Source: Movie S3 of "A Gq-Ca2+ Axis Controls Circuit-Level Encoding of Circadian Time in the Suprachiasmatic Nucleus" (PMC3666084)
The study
The authors keep slices of the mouse suprachiasmatic nucleus (SCN), the brain's main circadian clock, alive in culture. They use virus-delivered and genetically encoded reporters to follow intracellular calcium, other signalling and clock-gene products over long periods, and ask how these relate across the SCN circuit.

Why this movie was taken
It is part of the basic description of the reporters, filmed together in one slice. The slice comes from a young (postnatal day 4 to 6) Per2:luc knock-in mouse; no drug treatment is mentioned for this movie. Green is GCaMP3 fluorescence, expressed in neurons from a virus with the synapsin promoter (brighter when calcium rises). Magenta is bioluminescence from the Per2:luc fusion protein, which reports the level of the clock protein Per2. The three panels appear to be the same field: green alone (left), magenta alone (middle), merge (right). There are 183 frames; no clock or scale bar is visible in the frames supplied, and the frame interval is not stated for this movie.

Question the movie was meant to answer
How do the calcium and Per2 signals each change over time and across the slice, and how do they relate to each other?

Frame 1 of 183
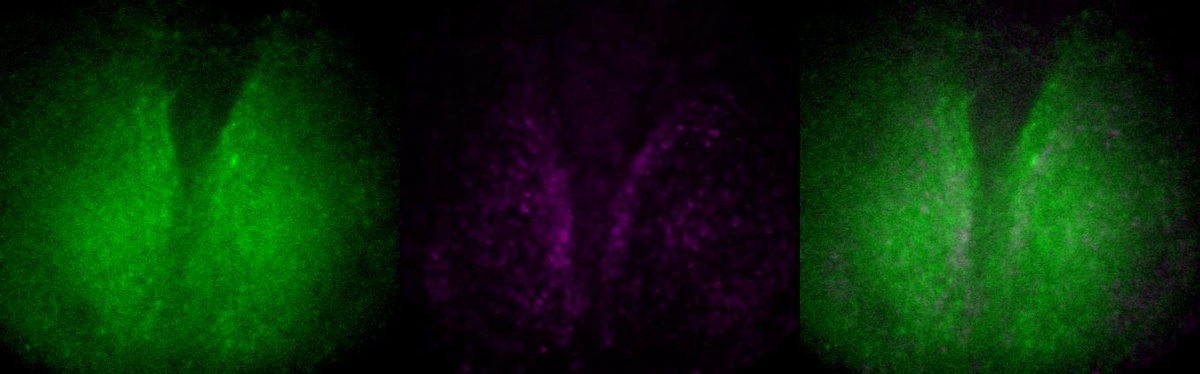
The two suprachiasmatic nuclei lie on either side of the third ventricle, the dark cleft that opens at what is probably the dorsal end of the slice. Each nucleus holds thousands of neurons with their own clock: CLOCK and BMAL1 drive *Per* and *Cry* transcription, and the PER and CRY proteins accumulate, repress that drive and are degraded, in a loop of about a day. Synaptic and peptide signals such as VIP keep the cells in step. Calcium rhythms are an output of this clock, but calcium also feeds back through CREB onto *Per* promoters, so the relative timing of the two reporters is informative. In other SCN slices, calcium peaks about 4 to 6 hours before PER2 protein in most cells (PMC5562299).

Here GCaMP3 forms a broad haze of overlapping somata and neuropil across both nuclei. Its brightness reflects expression as well as calcium, so one frame cannot say whether calcium is high or low. PER2::LUC is confined to discrete cell-sized spots, strongest in a band along the ventricle that curves over the dorsal edge of one nucleus, and sparse in the central and lateral tissue. The medial cells are therefore probably in a different clock phase from the core, perhaps leading it, although differences in expression level could look the same.

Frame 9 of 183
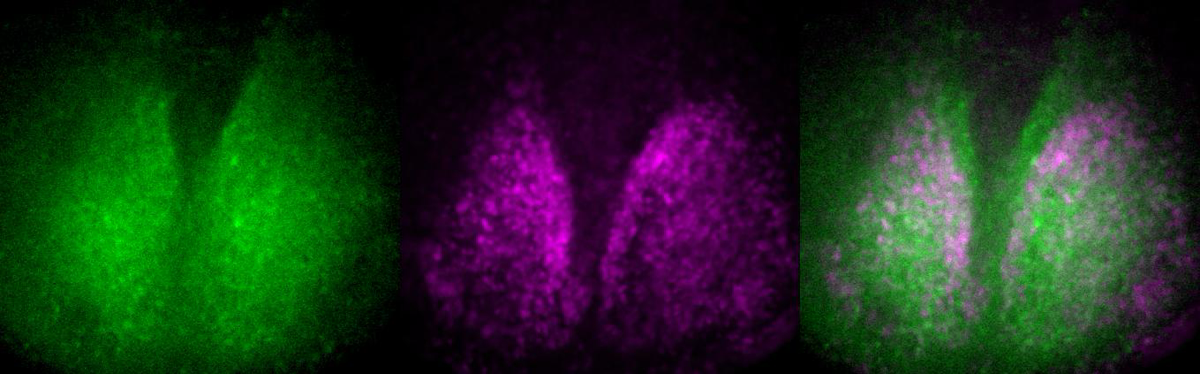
PER2 is now accumulating across both nuclei, so the slice has entered the rising phase of its protein cycle. The PER2::LUC rise starts in the cells beside the ventricle and over the dorsal edge. It then steepens as central and lateral cells, nearly dark in the first frame, brighten too. This supports the earlier guess that the medial and dorsal cells lead. The spread is probably a phase wave, with each neuron making its own PER2 on a staggered schedule, rather than protein moving between cells. A general change in luciferin supply would not readily give this order.

Calcium is rising as well. GCaMP3 climbs by roughly a sixth in the central body of both nuclei, where individual somata begin to stand out, but by only about 5% along the ventricle, where PER2 is climbing fastest. The central neurons thus gain calcium while their PER2 is still low, and the marginal cells gain PER2 with little new calcium. That would fit calcium leading PER2 within each region, perhaps because calcium boosts *Per2* transcription through CREB before the slower build-up of protein. Neither signal has yet peaked, so the lag can't be measured.

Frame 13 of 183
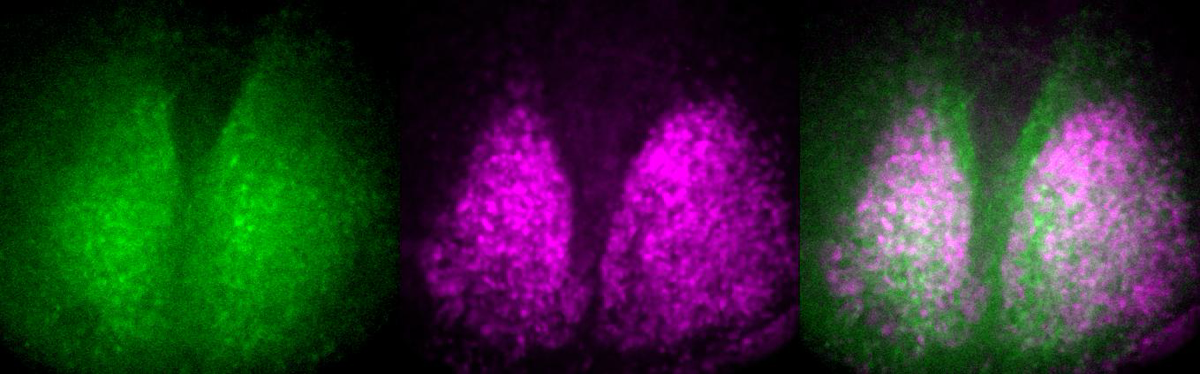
PER2 keeps accumulating, and the wave has now recruited most of both nuclei. The central and lateral neurons that were dim are filling in quickly, and the close-up tissue brightens steadily from the dorsomedial cells outward without any cell switching on abruptly. That gradual climb suits a protein made from already raised *Per2* mRNA faster than it is degraded.

The cells lining the ventricle, the earliest to brighten, no longer stand out from their neighbours. They are gaining little and may be nearing their peak while later cells catch up, although the brightest dorsomedial cells are close to display saturation, which would hide further rises. Neighbouring cells still differ in level, so synchrony is regional rather than cell-for-cell.

Calcium levels off at a maximum around frames 11 to 13. GCaMP3 is then brightest in the central body of both nuclei, with many distinct somata, while the ventricular margin has risen far less. Central neurons therefore reach high calcium while their PER2 is still climbing steeply. Probably the calcium signal is ahead of the protein by the time needed for transcription and translation, but only a later PER2 peak can give the lag.

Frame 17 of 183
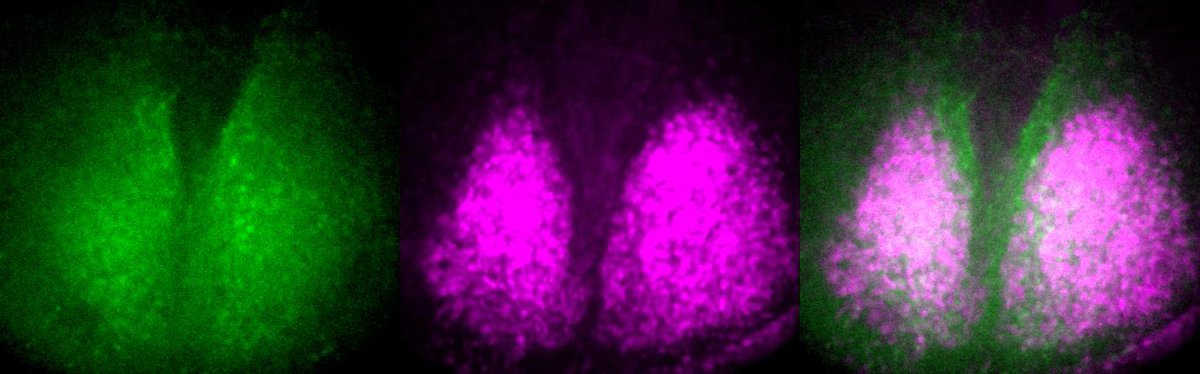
Calcium has turned over while PER2 is still being made faster than it is degraded. GCaMP3 falls from its frame 12 maximum, most in the central somata of both nuclei and hardly at all along the ventricle, so the central neurons are losing calcium as their own PER2 fills in. The two reporters now move in opposite directions, as expected if calcium peaks before PER2. Slow bleaching could also dim GCaMP3, but it would not explain the rise just before.

PER2's centre of mass has shifted from the ventricular edge into the body of each nucleus. The dorsal and central neurons have climbed so far that single cells merge into a clipped plateau, so their peak can't be timed here. The lateral and ventral neurons are also rising but remain dimmer, which fits a later phase, though lower PER2 expression there is possible. Cells on the medial rim have levelled off at about frames 14 to 17 and are now outshone by the interior, so the first cells to rise are also the first to reach their peak.

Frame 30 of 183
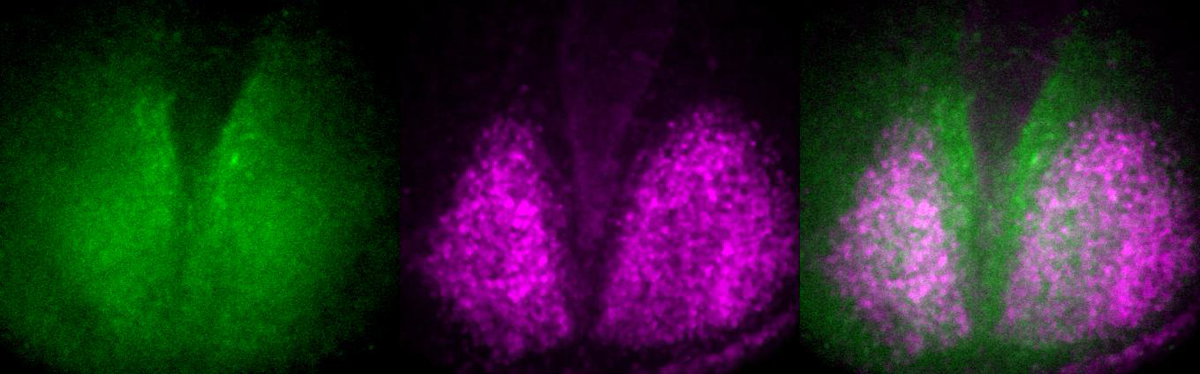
PER2 has passed its peak and is now being degraded faster than it is made. The clipped plateau is widest around frames 21 to 23, then breaks up into separate cells by frame 28 and dims further by frame 30. The cells beside the ventricle and along the dorsal edge fall first, several frames ahead, while a lateral belt, clearest in one nucleus, and the ventral neurons peak a few frames later and stay comparatively bright. The fall therefore roughly repeats the order of the rise, so the regional differences are at least partly in phase rather than only in expression level. Probably PER–CRY has shut down *Per2* transcription while CK1-driven phosphorylation sends existing PER2 to the proteasome, as known from other work.

Neuronal calcium completes its fall by about frames 23 to 26, just after the PER2 plateau, and then stays flat: GCaMP3 is an even, dim haze with few distinct somata through frame 30. From its maximum near frame 12 to the PER2 plateau near frame 22, calcium leads by about 10 frames. The flat floor suggests that low calcium is a lasting state of the central neurons, but bleaching stays possible until calcium recovers.

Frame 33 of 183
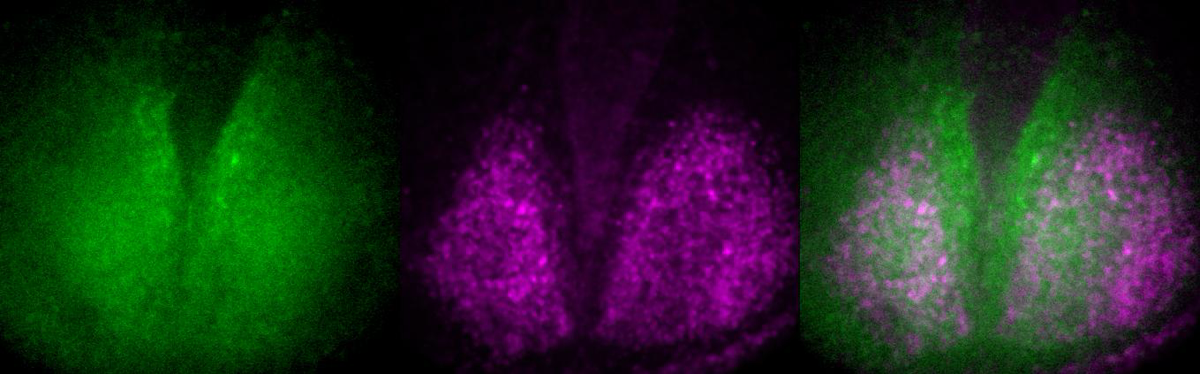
PER2 clearance now dominates in nearly every neuron of both nuclei. PER2::LUC falls steadily from frame to frame, and no region brightens against the trend. The central and medial tissue has lost the most contrast, while the lateral belt of the larger-looking nucleus still holds more PER2, so the phase order persists, though the whole population is now on the falling limb. Such a smooth, shared decline fits continuing proteasomal turnover with little new synthesis, probably because PER–CRY still represses *Per2*. A few isolated cells stay bright amid dimmer neighbours. They may be late-phased or simply express more PER2, and only their next peak could separate these.

Neuronal calcium stays at its floor in the body of both nuclei. GCaMP3 there has not changed since about frame 26, with only a 1 to 2% lift along the ventricular margin that is too small to call a recovery. Calcium thus reached its low while PER2 was at its highest and stays low while PER2 is cleared. Probably the central neurons are in a quiet, night-like state, but the movie does not show firing.

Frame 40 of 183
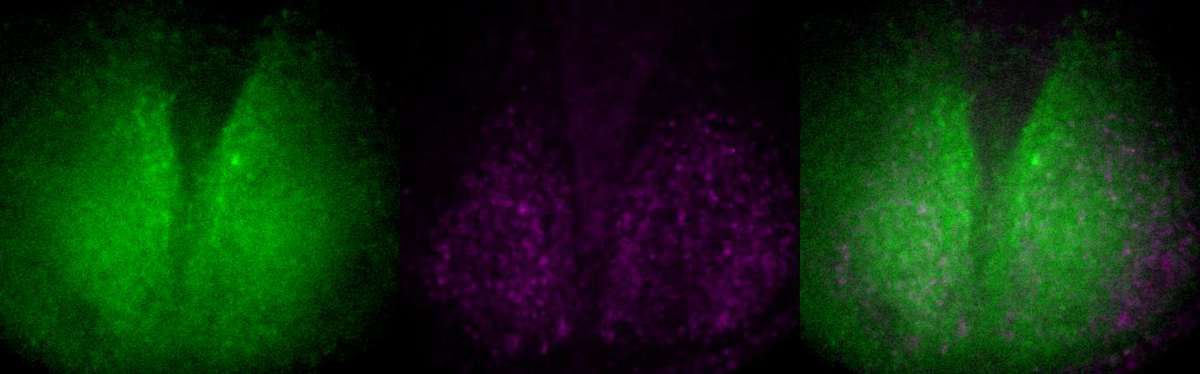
The cells beside the ventricle are the first to raise calcium for the next circadian day, while PER2 is still approaching its trough. GCaMP3 brightens in a thin band along the ventricle in both nuclei and over the dorsal edge of the larger-looking one, by about 5 to 8% since frame 30, whereas the central tissue has gained only 2 to 3%. This is the same band whose PER2 led the first cycle, so calcium seems to follow the same spatial order. A regional rise of this kind argues against bleaching as the cause of the earlier decline. Probably the marginal neurons are depolarising as PER–CRY repression lifts, and calcium may help prime *Per2* through CREB before protein reappears.

PER2::LUC drops steeply up to about frame 37 and then more slowly, leaving faint single cells across both nuclei. That slowing curve is expected when proteolysis removes a dwindling pool with little new synthesis. The lateral and ventral cells of the larger-looking nucleus keep the largest share of their PER2, so the late-phase belt persists, and no medial cell has begun a new rise. GCaMP3 in that belt has not yet moved.

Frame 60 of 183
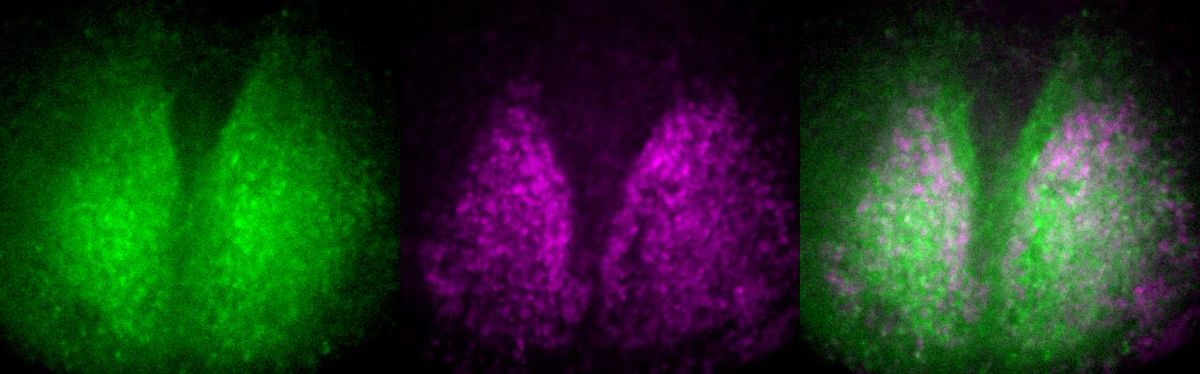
The clock has started its next PER2 cycle, and the medial cells lead in both signals. Calcium along the ventricular margin reaches a local maximum near frame 43, just as the same cells reach their PER2 trough, and then slips by frame 50. Central calcium stays low until about frame 46, then climbs steeply, with GCaMP3 brightening by about a third in the central somata by frame 60. Calcium therefore travels from margin to centre over some 17 frames, about eight hours if the period is near 24 h. The margin brightens again with the centre, but scattered light from the central somata probably contributes.

PER2::LUC is lowest around frames 43 to 45 in the medial strips, 48 in the centre and 50 in the lateral cells, some of which are still losing their last PER2 as the strips rise. From frame 50 the rise thickens along the dorsomedial edge, then accelerates through central and lateral neurons by frame 60. Repeating this order makes it a stable phase map of the network, probably maintained by intercellular coupling. The frame 1 pattern returns near frame 49, so one cycle is roughly 48 frames. In each region calcium rises before PER2, which supports a calcium lead, though not causation.

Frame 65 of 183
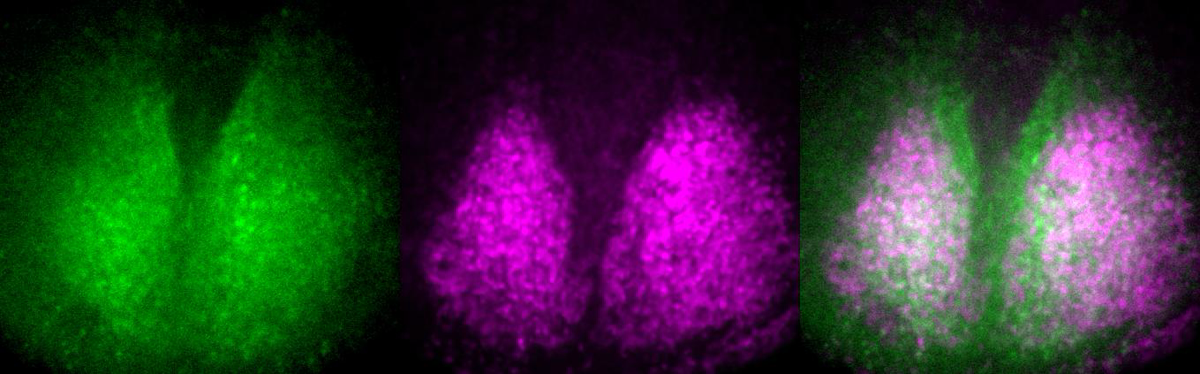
Neuronal calcium has turned over while PER2 is still accumulating, so the two rhythms separate for a second cycle in the same order. GCaMP3 peaks around frames 61 to 62, higher than near frame 12, and has already lost about a fifth of its central rise, with the central somata still brightest. The turnover recurs at the same stage of the PER2 rise and about 49 frames after the last one, as an intrinsic rhythm would, and the higher second peak rules out bleaching as its cause. If PER2 again plateaus about 49 frames after its first peak, near frame 71, calcium leads by about a fifth of a cycle, or some five hours if the period is near 24 h.

PER2::LUC climbs steadily through the interior. Dorsal clusters reach display saturation first, then central neurons fill in, while lateral and ventral cells rise but lag. The ventricular rim has levelled off, first in the smaller-looking nucleus, and is again outshone by the interior. Probably translation of abundant *Per2* mRNA is outpacing degradation, so protein can build even after calcium starts to wane.

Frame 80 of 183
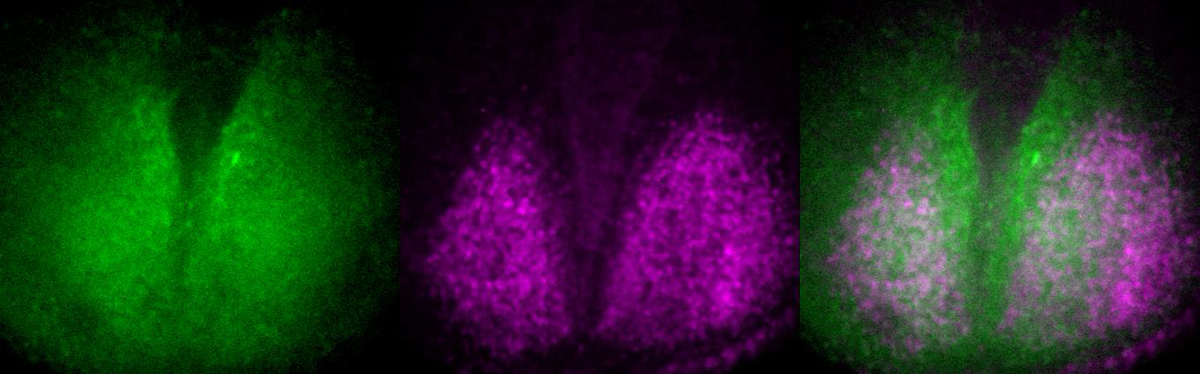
PER2 has peaked and entered net clearance for a second time. PER2::LUC is broadest around frames 70 to 73, about 49 frames after the first plateau, then falls quickly through frame 80. Cells on the ventricular rim peak at about frames 62 to 66 and are clearly dimming by frames 70 to 73 while the interior is still clipped, so the early-rising cells do peak first, as suspected in the first cycle. Dorsal and central neurons follow, and the lateral belt of the larger-looking nucleus again keeps PER2 longest. Renewed PER–CRY repression and proteasomal turnover probably drive the fall.

Neuronal calcium drops back to its floor at the PER2 plateau. Central somata lose their contrast by frames 70 to 75, leaving a diffuse haze that is then flat through frame 80. The central calcium peak is a pulse about 14 frames wide at half height, and its upper half rises and falls at similar speed, with a slower foot before it. Calcium in these neurons therefore behaves more like a daily pulse of roughly seven hours on a long low floor than a slow ramp, if the period is near 24 h.

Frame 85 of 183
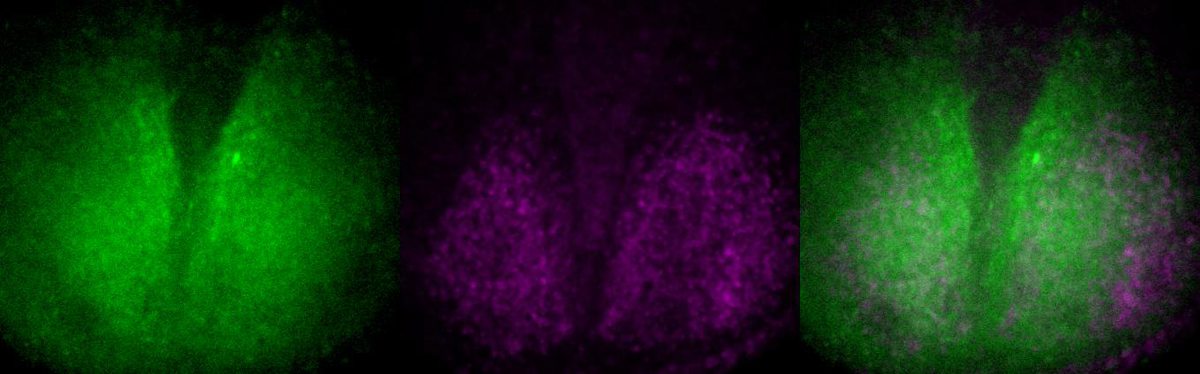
PER2 clearance continues in all regions of both nuclei, a little past its fastest point near frame 79, while calcium is only just lifting off its floor at the ventricular margin. PER2::LUC loses about half its displayed brightness in five frames, about two and a half hours if the period is near 24 h. A drop this steep needs rapid turnover with little new synthesis, probably proteasomal degradation while *Per2* is still repressed. The lateral belt of the larger-looking nucleus dims too, but keeps a larger share of its peak than its neighbours, so the late phase there holds for a second cycle.

GCaMP3 gains about 3% along the ventricle, in the same paraventricular band that led the last cycle, and less than that in the central haze, where few somata are distinct. The margin thus seems to start the next calcium rise first again. The lateral belt has barely changed, which fits its later phase, though sparse viral expression there would also hide a small rise.

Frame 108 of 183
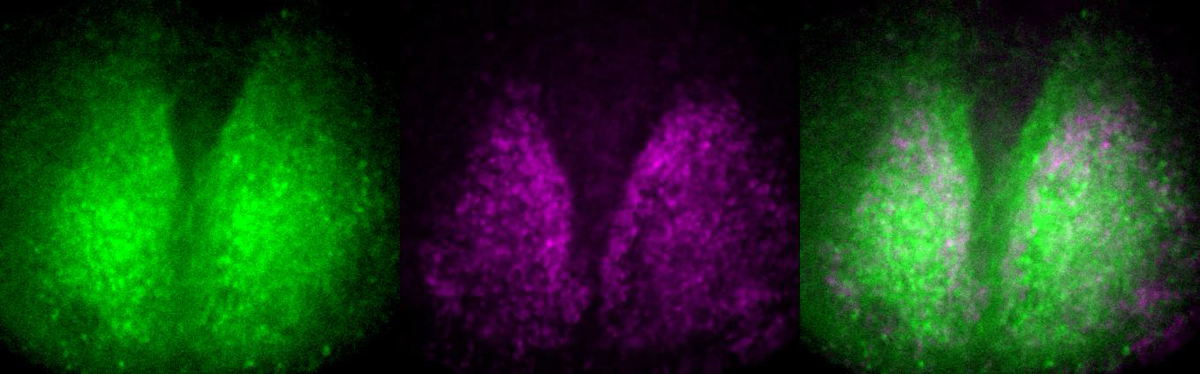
The network has passed through its PER2 trough and begun a third rise, again from the ventricular cells. PER2::LUC bottoms out at about frames 90 to 94 in the medial strips, 97 in the centre and 99 in the lateral cells, about 48 frames after the last trough in each place. The strips strengthen and extend dorsally through frame 100, then the rise steepens and takes in much of the interior by frame 108. The route isn't purely medial to lateral: small ventrolateral patches, clearest in the smaller-looking nucleus but also present in the other, brighten by frames 100 to 104, two or three frames before the central cells fill in. Not every peripheral cell is therefore late.

Calcium shows its own progression clearly. GCaMP3 along the ventricle climbs to a first maximum near frame 93, when the same cells are at their PER2 trough, and then holds. The central somata rise from about frame 97, climb sharply after 100 and soon outshine the margin. Central neurons thus raise calcium while their PER2 is still low, as expected if calcium leads locally. Probably the signal reflects coupled cells with staggered clocks, each of which makes PER2 later.

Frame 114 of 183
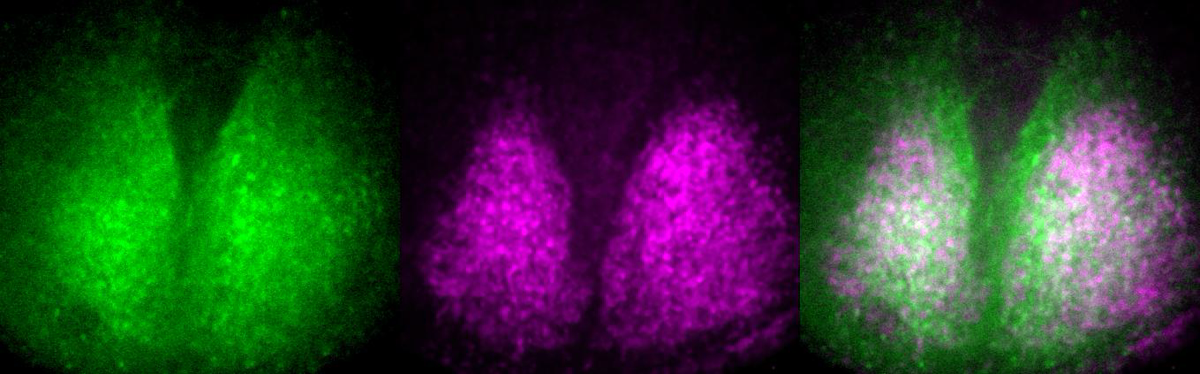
Calcium has turned over for a third time while PER2 is still accumulating quickly, so central neurons are again losing calcium as their PER2 builds. GCaMP3 is highest around frames 109 to 110, then fades through the central somata of both nuclei. That is about 48 frames after the previous calcium peak, which matches the PER2 period and argues for one shared clock driving both. The peak is higher than the last one, probably because virus-driven GCaMP3 is still accumulating. Calcium is waning while abundant *Per2* mRNA is probably still being translated.

PER2::LUC rises in every frame without any abrupt switching on, fastest near frame 110 and already a little slower by 114. Dorsomedial clusters in the larger-looking nucleus are brightest and a few begin to clip by frames 112 to 114, central neurons fill in behind them, and lateral and ventral cells rise but lag. The ventricular rim levels off near frame 112 and is outshone by the interior, as in both earlier cycles. If the calcium lead holds, PER2 should plateau near frame 120.

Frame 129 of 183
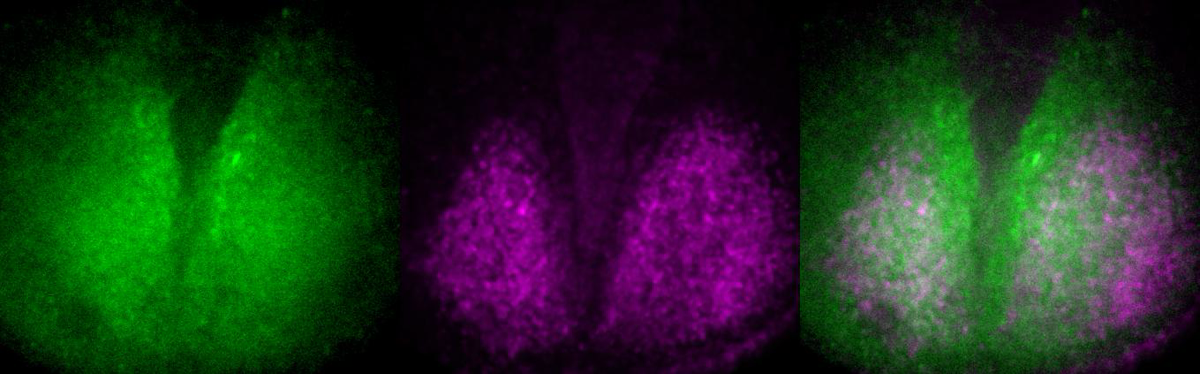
PER2 has turned from net accumulation to net clearance for a third time. PER2::LUC is broadest around frames 119 to 121, within the predicted window and about 49 frames after the last plateau, then falls in both nuclei through frame 129. Cells on the ventricular rim peak near frames 112 to 116 and are losing PER2 by 117 to 121 in the smaller-looking nucleus, while the interior is near its maximum. Dorsomedial cells of the larger nucleus then dim, and central cells of the smaller one follow the other side by less than a frame, so the two nuclei are almost in step. The lateral belt again holds PER2 longest. Probably repression of *Per2* has returned and degradation now outpaces translation.

Neuronal calcium drops back to its floor as PER2 plateaus. GCaMP3 loses its central somata by frames 119 to 121, is lowest near frame 124, and has lifted only 1 to 2% by frame 129. Calcium's peak thus precedes PER2's by about 10 frames, a fifth of a cycle as before, though the lead alone cannot show that calcium drives *Per2*.

